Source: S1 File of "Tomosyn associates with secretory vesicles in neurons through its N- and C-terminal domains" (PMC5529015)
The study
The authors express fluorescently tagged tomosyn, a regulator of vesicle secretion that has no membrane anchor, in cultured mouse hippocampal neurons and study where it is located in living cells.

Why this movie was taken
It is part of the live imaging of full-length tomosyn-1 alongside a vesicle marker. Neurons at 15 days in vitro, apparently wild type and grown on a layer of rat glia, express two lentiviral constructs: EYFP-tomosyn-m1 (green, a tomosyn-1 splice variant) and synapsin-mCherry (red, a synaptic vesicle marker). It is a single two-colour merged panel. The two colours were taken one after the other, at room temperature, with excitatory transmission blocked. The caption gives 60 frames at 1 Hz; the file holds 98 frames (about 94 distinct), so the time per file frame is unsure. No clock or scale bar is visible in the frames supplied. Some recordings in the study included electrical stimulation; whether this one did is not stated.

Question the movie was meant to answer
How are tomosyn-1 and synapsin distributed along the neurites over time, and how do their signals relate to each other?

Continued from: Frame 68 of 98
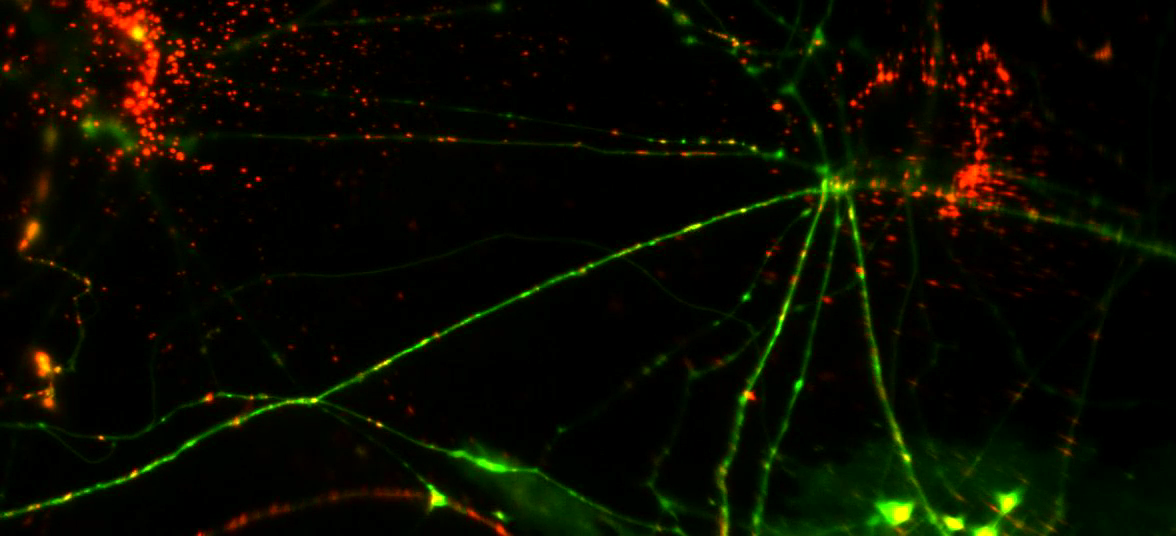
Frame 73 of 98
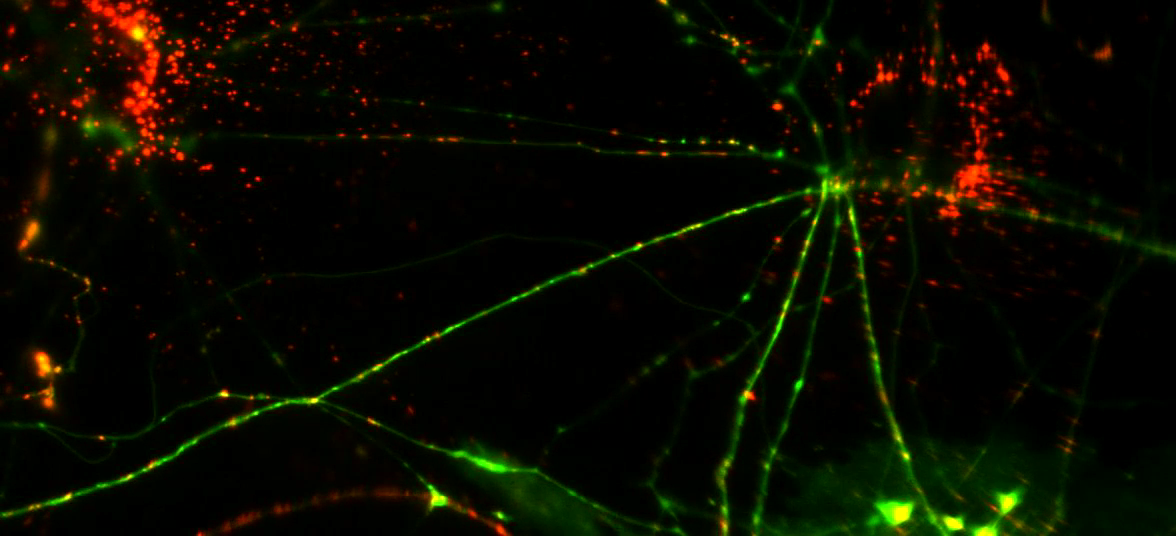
Vesicle carriers split and merge on two axons. On the rightmost process, the moving cluster divides: a synapsin-rich leader runs on toward the junction, while a double-labelled part stays and then starts to drift away from it. Cargo moving together thus need not share its fate, and the leader keeps less tomosyn than the joined cluster had.

On the thin branch feeding the lower fork of the long bundle, the large synapsin-rich packet, now joined by the small double-labelled carrier, speeds up and reaches a tomosyn bead, where all three signals merge. The bead barely moves, so this new overlap is probably an encounter with resident tomosyn. Whether the packet docks, binds this tomosyn or passes it is open.

On the axon descending from the fork, a compact double-labelled spot creeps toward it and keeps both signals. Little tomosyn background surrounds it here, so this is one of the strongest co-transport cases. The faint-branch packet continues toward the junction. The tomosyn-rich varicosity and large synapsin body beside the downward processes remain fixed.

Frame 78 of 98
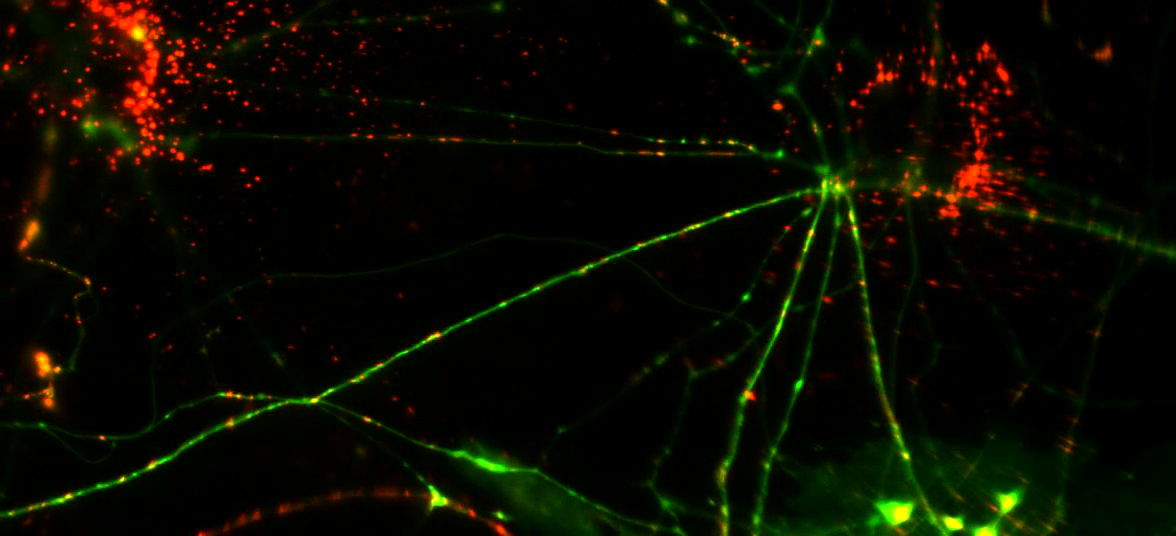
A small carrier bearing both proteins now leaves the merged spot on the thin branch feeding the lower fork of the long bundle. The signals stay compact at first, then resolve into three along the axon: tomosyn bead behind, large synapsin-rich packet next, small double-labelled spot leading toward the fork. This favours passage over lasting docking. The small spot is probably the carrier that had caught up earlier, although new exchange cannot be excluded.

On the faint branch, the synapsin packet continues toward the junction at a steady pace with weak tomosyn, leaving the resident bead far behind. This synapsin traffic does not require a matching bright tomosyn load.

On the rightmost process, the synapsin-rich leader runs on toward the bright double-labelled site near the junction, while the part left behind drifts the other way. On the leftmost thick process, an outgoing synapsin packet meets one heading for the junction. The tomosyn-rich varicosity and large synapsin body remain fixed, consistent with a lasting resident pool.

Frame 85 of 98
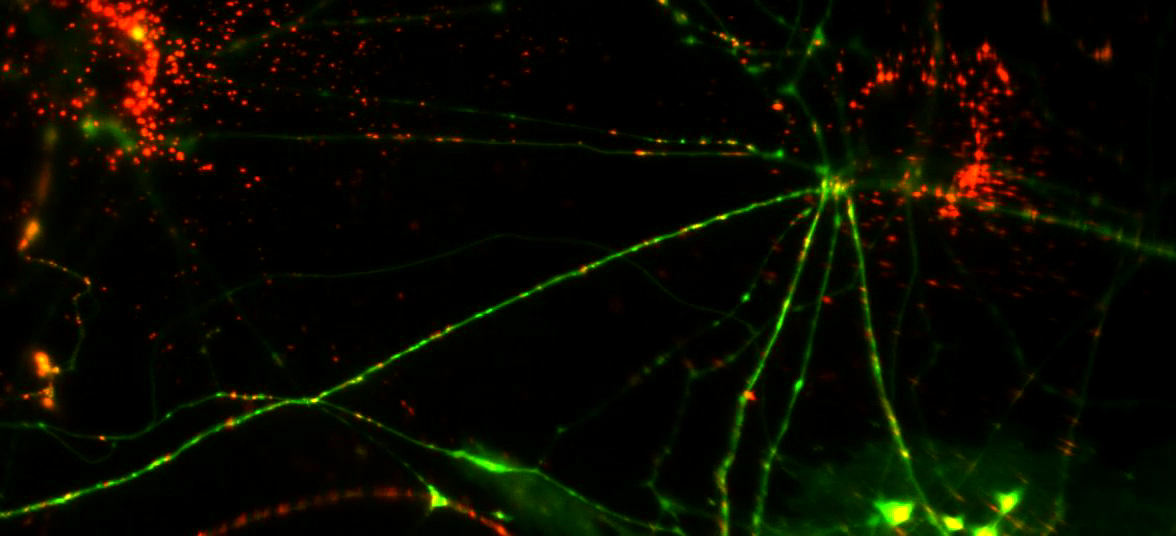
The synapsin packet on the faint branch reaches the tomosyn-bearing stretch next to the junction and appears to divide. It lengthens, then resolves into two weaker spots, one leading and one lagging, that begin to overlap local tomosyn. Because it arrived with little tomosyn, this overlap probably comes from tomosyn already there rather than from shared transport.

On the thin branch feeding the lower fork, the small double-labelled carrier runs on to the next resident double-labelled spot, leaving the large synapsin packet and the tomosyn bead well behind. That settles the earlier question for this carrier: it passed the tomosyn-rich site without docking there.

On the rightmost process, the synapsin-rich leader enters the bright double-labelled site near the junction. On the leftmost thick process, a packet that came from the junction slows and draws together with a more synapsin-rich spot coming the other way, while another synapsin packet goes on past toward the junction. Opposing traffic meets here, and crowding could hide exchange. The tomosyn-rich varicosity and large synapsin body stay fixed, so the resident pool persists beside this traffic.

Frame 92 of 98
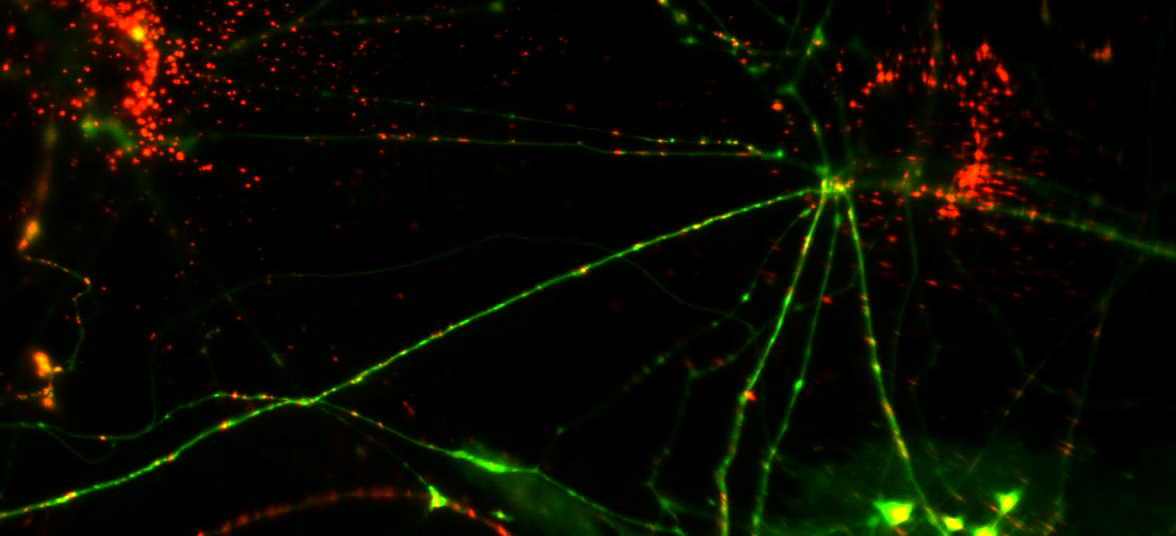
Vesicles on the thin axon above the long bundle move steadily away from the junction, against most of the traffic on the other processes. The packet there is synapsin-rich but has a clear, weaker tomosyn signal that advances with it, and the axon around it holds little tomosyn. Co-transport is therefore easier to see here than in the filled bundle. The beads strung beside it near the junction mostly stay put, so this is not drift. A smaller synapsin spot on the same fibre or a close neighbour shifts toward the junction, so vesicles probably move both ways here.

On the faint branch, the leading part of the packet passes the tomosyn swelling beside the junction and stops just beyond it; a weaker part remains short of the swelling. On the rightmost process, the synapsin-rich leader leaves the bright site and enters the junction, while the part it shed keeps drifting outward.

On the leftmost thick process, the two approaching spots are now one compact double-labelled patch, through merging or mere crowding, and a tomosyn-rich bead with little synapsin moves outward. The tomosyn-rich varicosity and large synapsin body remain fixed.

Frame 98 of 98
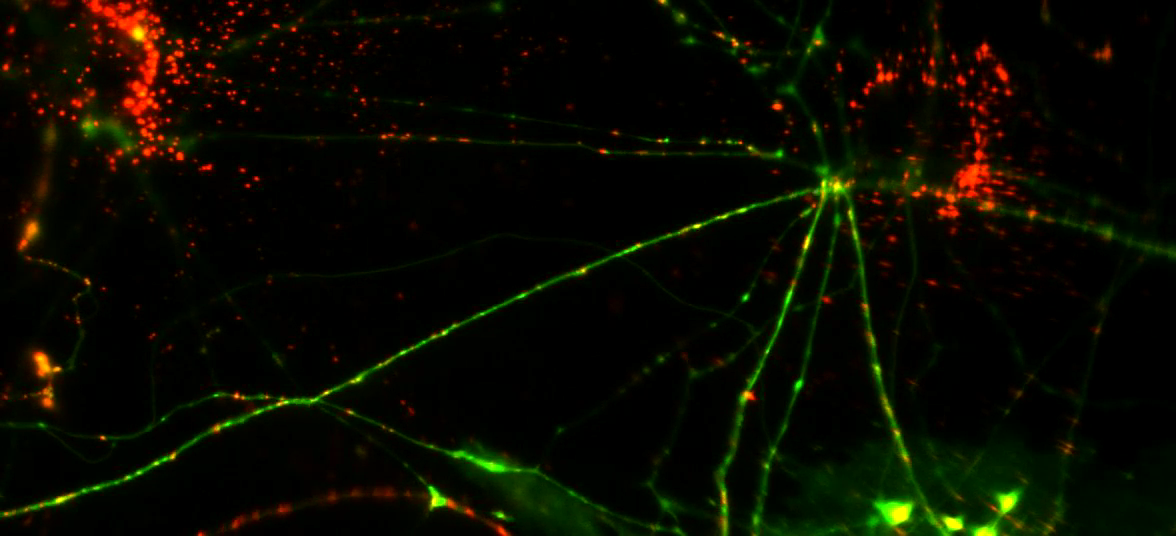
Axons keep moving a few packets as the movie ends, while the largest concentrations of each protein stay in place. On the thin axon above the long bundle, the synapsin-rich packet moves farther from the junction with its weaker tomosyn signal, confirming sustained outward movement. On the leftmost thick process, a synapsin-rich spot below the double-labelled patch edges toward the junction, and a tomosyn-rich bead continues outward. The patch persists, so the two earlier spots may have joined, though crowding could still explain it.

On the rightmost process, a second mixed spot becomes distinct late, farther from the junction than an existing one; vesicles may have left that cluster, but their origin is unclear. The spot shed earlier from the synapsin-rich packet drifts on outward.

The tomosyn-rich varicosity and large synapsin body never visibly move. Overall, the movie supports three tomosyn pools: one resident or diffuse, one that travels with synapsin packets in widely differing amounts, and one in moving tomosyn-rich beads with little synapsin. What holds tomosyn on each is not shown.

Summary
Axons maintain synaptic vesicle clusters and move vesicle packets between them by active transport; whether on microtubules or actin is not shown. Here, tomosyn fills the neurites almost continuously and concentrates in swellings, while synapsin is more punctate. A tomosyn-rich varicosity and a large synapsin body stay fixed from frame 1 to 98. Around them, packets move in both directions. A double-labelled packet runs along the long bundle into the junction (frames 1–46). On the faint branch, one synapsin packet travels toward the junction from frame 1 to about 90 without reversing. It takes most of the synapsin from a first bead (18–25), slows at an axon crossing (about 28–36), and passes a second, tomosyn-rich bead (46–54). On the rightmost process, a synapsin-rich packet passes a tomosyn swelling (32–39), joins a double-labelled cluster and leaves with it (51–63), sheds part of it (about 70) and enters the junction (about 87). On the thin branch feeding the lower fork, a small double-labelled carrier catches a large synapsin packet, merges with it at a tomosyn bead and runs on (63–87). A double-labelled packet on the upper thin axon moves outward, with one brief reversal. Only about 57–60 of the 98 file frames are different images, matching 60 images at 1 Hz, so the movie lasts about a minute and single-frame halts are repeats.

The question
The movie answers this largely. The two distributions overlap without matching: tomosyn is continuous with local enrichments, synapsin punctate, with many shared spots and some dominated by one protein. Over time, part of the tomosyn moves with synapsin packets. This is clearest on the axon descending from the lower fork, where background is low (1–98), and on the long bundle (1–46) and rightmost process (1–87). Tomosyn sits slightly behind moving packets, further behind faster ones, and on the trailing side in both directions, as expected if each carrier bears both proteins and tomosyn is recorded first. The amount varies widely. On the faint branch it is so weak that colour crosstalk cannot be excluded; in the companion movie of the CC construct, moving synapsin shows a similarly weak match. Other tomosyn stays behind when vesicles leave (18–25, 46–58), and some tomosyn-rich beads move with little synapsin, as on the long bundle (about 20–85). The molecular link, and any response to stimulation, cannot be judged.

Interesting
1. Resident tomosyn can remain when vesicles leave. The first faint-branch bead loses most of its synapsin but keeps roughly two thirds of its tomosyn peak. Tomosyn there may bind plasma-membrane SNAREs, or the swelling may simply contain more cytosol. I am confident of the loss, not the cause. Photobleaching recovery, with a soluble volume marker and a SNARE-binding mutant, would distinguish these.

2. Tomosyn-rich beads with little synapsin move in both directions. They may be another vesicle class, such as dense-core vesicles, or vesicles with little synapsin. I am confident of the movement, unsure of the identity. Simultaneous two-colour imaging with dense-core and integral synaptic vesicle markers would test it.

3. Packets meet, join and divide: one collects synapsin from a bead, another takes a cluster along and later sheds part. In other hippocampal axons, vesicles are exchanged between terminals (PMC2908741), and recycling vesicles travel in actin-dependent bouts (PMC7578807). I am fairly confident of the redistribution here, less so that vesicles rather than synapsin alone change hands. Photoconverting one packet, with and without actin or microtubule disruption, would test this.

